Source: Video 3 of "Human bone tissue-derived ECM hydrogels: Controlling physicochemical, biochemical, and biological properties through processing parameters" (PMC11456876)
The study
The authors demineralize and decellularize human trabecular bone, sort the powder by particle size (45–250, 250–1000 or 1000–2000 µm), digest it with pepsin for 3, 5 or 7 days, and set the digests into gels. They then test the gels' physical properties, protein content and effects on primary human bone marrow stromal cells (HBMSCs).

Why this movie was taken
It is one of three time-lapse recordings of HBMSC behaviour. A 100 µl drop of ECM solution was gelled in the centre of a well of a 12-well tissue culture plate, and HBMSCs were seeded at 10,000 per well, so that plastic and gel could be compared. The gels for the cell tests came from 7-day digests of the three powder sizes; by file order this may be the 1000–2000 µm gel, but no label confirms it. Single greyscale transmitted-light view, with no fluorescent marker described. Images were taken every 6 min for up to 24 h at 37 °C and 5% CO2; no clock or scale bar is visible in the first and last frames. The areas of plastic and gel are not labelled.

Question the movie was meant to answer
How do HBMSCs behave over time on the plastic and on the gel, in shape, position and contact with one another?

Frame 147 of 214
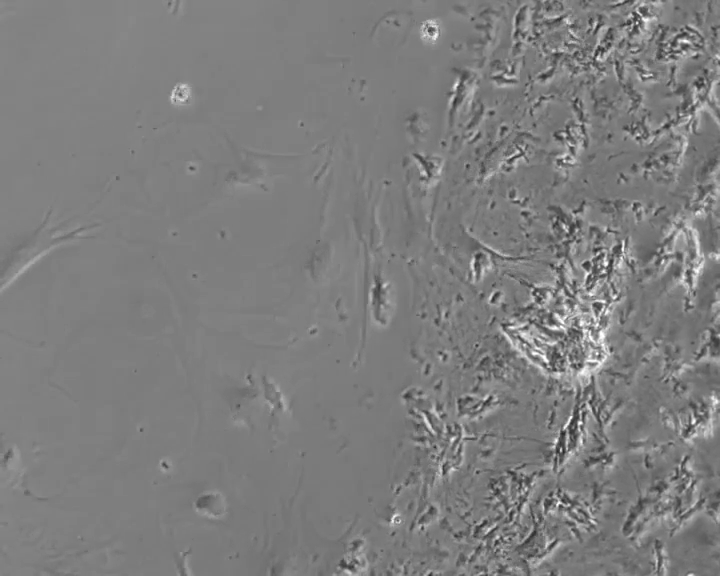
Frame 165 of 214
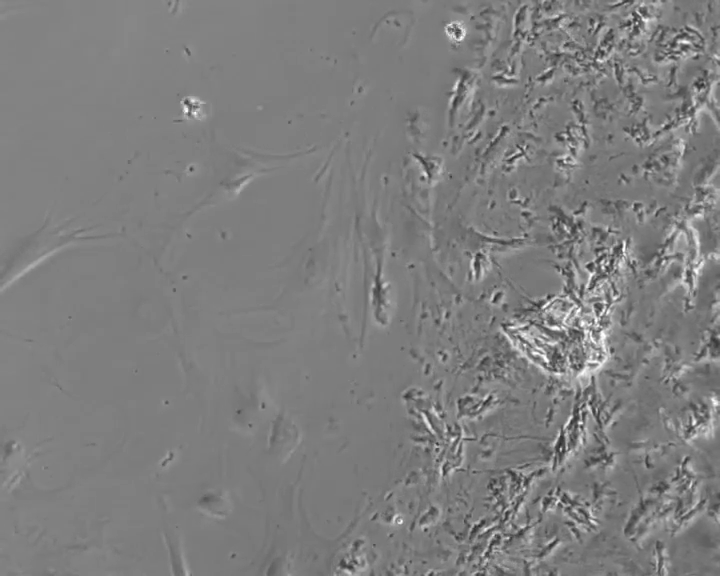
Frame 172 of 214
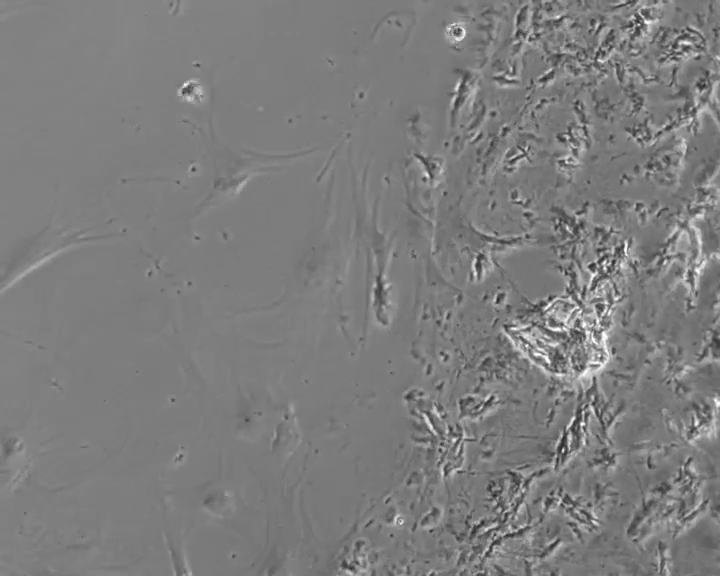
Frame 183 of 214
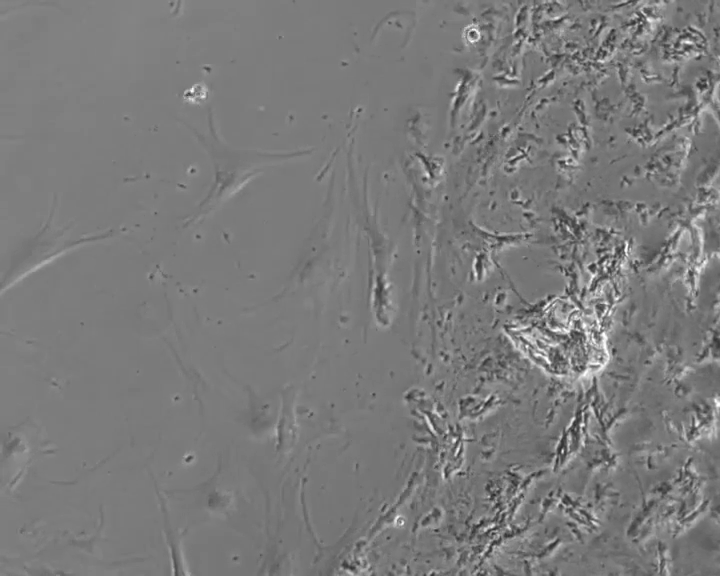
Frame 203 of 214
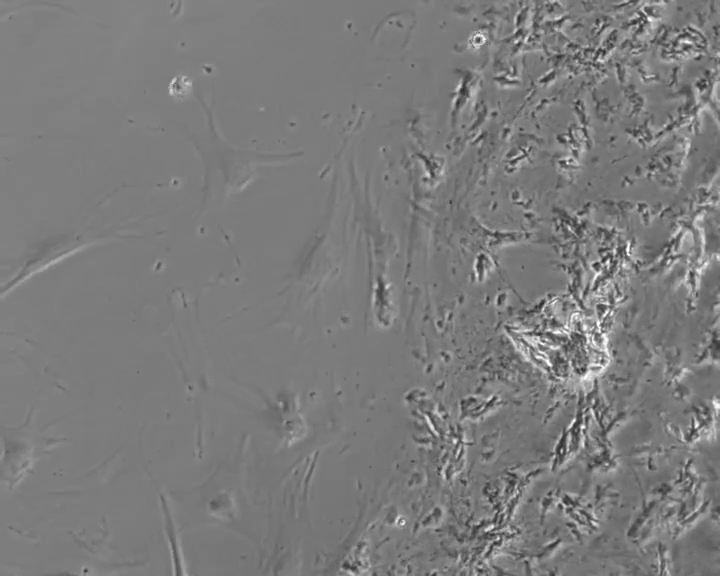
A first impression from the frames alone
A cell appears to peel a thin film of gel off the plastic and fold it onto the large mass. Seen: the area between oval fragment and mass is still granular and crossed by fine lines at frame 147. By frame 153 it is as smooth as bare plastic, with sharp borders, and it stays smooth to frame 214, about six hours. Over the same interval a new bright, folded texture appears on the shoulder of the mass next to the cleared patch. Inference: the thin gel layer tore and was gathered on the mass, so the event is matrix delamination as well as a cell letting go. Notes 15 and the summary mention the smooth patch but not the matching gain of folded material. This is permanent removal of gel, unlike the reversible shift of the strands below the mass. It would mean the drop's thin rim is weakly bonded to plastic and that cells there can expose the underlying surface.

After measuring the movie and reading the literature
A hole opens in the gel's rim
Once in three movies, a sheet of material stretched between a small fragment and a large lump at the edge of a bone-matrix gel lets go, leaving a smooth hole about 30 µm wide that widens for roughly two hours and stays open.

No test here can show that gel left the plastic: there is no matrix label, depth, contraction block or cell-free gel. The measurement that could support folding onto the mass came out against it. What follows is one event in one of three movies.

The clearing is real. Between the oval fragment and the shoulder of the large mass, stretched material crossed by fine lines gives way to a smooth, sharply bordered gap. Its area was at most 50 pixels at frames 140-146, 477 at frame 151 and about 1,900 by frame 170, and it stayed open to the end, about six hours. Nearby thin gel kept its texture. Of 220 gel boxes, five lost over half their texture for good; two lie in this hole and only its core became as smooth as plastic. The other movies gave 0 of 176 and 1 of 284, neither a hole. The main step coincides with a whole-image change shared by all three files, probably a video key frame, but the patch changed over ten times more than controls, began one ordinary frame earlier and grew for two hours afterwards. Drift was negligible.

Was gel lost, or only a cell? Probably gel, at least in the upper half: rim debris visible from frame 4, before a cell covered it, did not return. Against this, the debris match was already poor before the tear, a lower strip was fairly smooth in the first 20 frames, and the hole ended darker than plastic. Loss of a cell sheet alone remains possible at about one in five.

The transfer to the mass is only suggested. The shoulder pattern changed at the right time and looks folded, but texture did not rise and brightness gained only briefly. Striations were already forming, and the folded object may be a cell body present since frame 1. The upper half opened along a neighbouring cell's margin, not towards the mass.

A particle at the border sprang back 2.7 pixels some 30-50 minutes before the hole. That fits release of a loaded link, but 13 of 98 gel patches in this movie jump as far at some time, nearly always without a hole, so it is weak evidence. Traction as cause is inferred.

The source text, Figs 8 and 9 and the supplement do not mention it. Cells clearing weakly held matrix is known, the nearest opened case being adsorbed fibronectin, as is irreversible traction damage to collagen. This is a new instance of a familiar kind, and a caution for gel-drop assays.

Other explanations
1. Only a cell sheet let go, matrix intact: about 21%. For: radiating lines at 143-150 look like a taut lamella; the lower strip was smooth at the start; the fold-like object may be the cell body that sat at x~540,y~297 since frame 1. Against: rim debris in the upper part does not return; the hole is smoother than uncovered rim next to it. Not testable without a membrane dye.
2. Enzymatic digestion as sole cause: about 5%. For: plausible (established knowledge) and could prime failure. Against: most opening in one 6-min step with a pattern change at the anchor. Not testable without an inhibitor.
3. Passive gel shrinkage or disturbance without cells: about 2%. For: no cell-free control. Against: local, no global jump.
4. A smooth cell over the rim hides the texture: about 2%. Against: phase contrast should still show the debris; specks come and go in the hole.
5. Focus, stage shift or codec refresh: <1%. For: a key-frame-like change falls on the same step. Against: effect more than 10 times control regions, begun one ordinary frame earlier, growing for 20 frames after.

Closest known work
Nearest, PMC3090403 (passages opened): cells pull adsorbed fibronectin off a surface, leaving dark cleared zones and bright fibrils; it cites Avnur & Geiger 1981 and Grinnell 1986, which I did not open. Same: mechanical removal and gathering of weakly held matrix. Differs: a protein layer, subcellular, fixed samples. PMC5635002 (passages opened): traction irreversibly deforms collagen gels without needing MMPs. Differs: bundling inside a gel, no hole. PMC12123575 (passages opened): physically adsorbed coats on polymer are weak and cells come off. Differs: flow shear. PMC4799373 (abstract only): fibroblasts close gaps cut in collagen, the opposite outcome. Left as new: one live, abrupt, lasting opening in a decellularised-bone gel rim. Nine searches of titles and abstracts found no exact match.

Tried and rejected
Lasting gain on the shoulder by texture, mean and bright pixels: not found. Debris tracking through the tear: lost beforehand. Recoil as a specific sign of the tear: weakened, since 13 of 98 gel patches in this movie make jumps of that size at some time; 0 of 84 in mmc2 and 2 of 118 in mmc3. Optical flow: agrees with motion of the right border, not used for numbers. Second candidate clearing at y428,x529: gradual, no sharp hole. First texture-loss map: mixed with moving cells on plastic, so replaced by gel-only boxes. Codec key frame as cause: rejected. First script failed for a missing module.

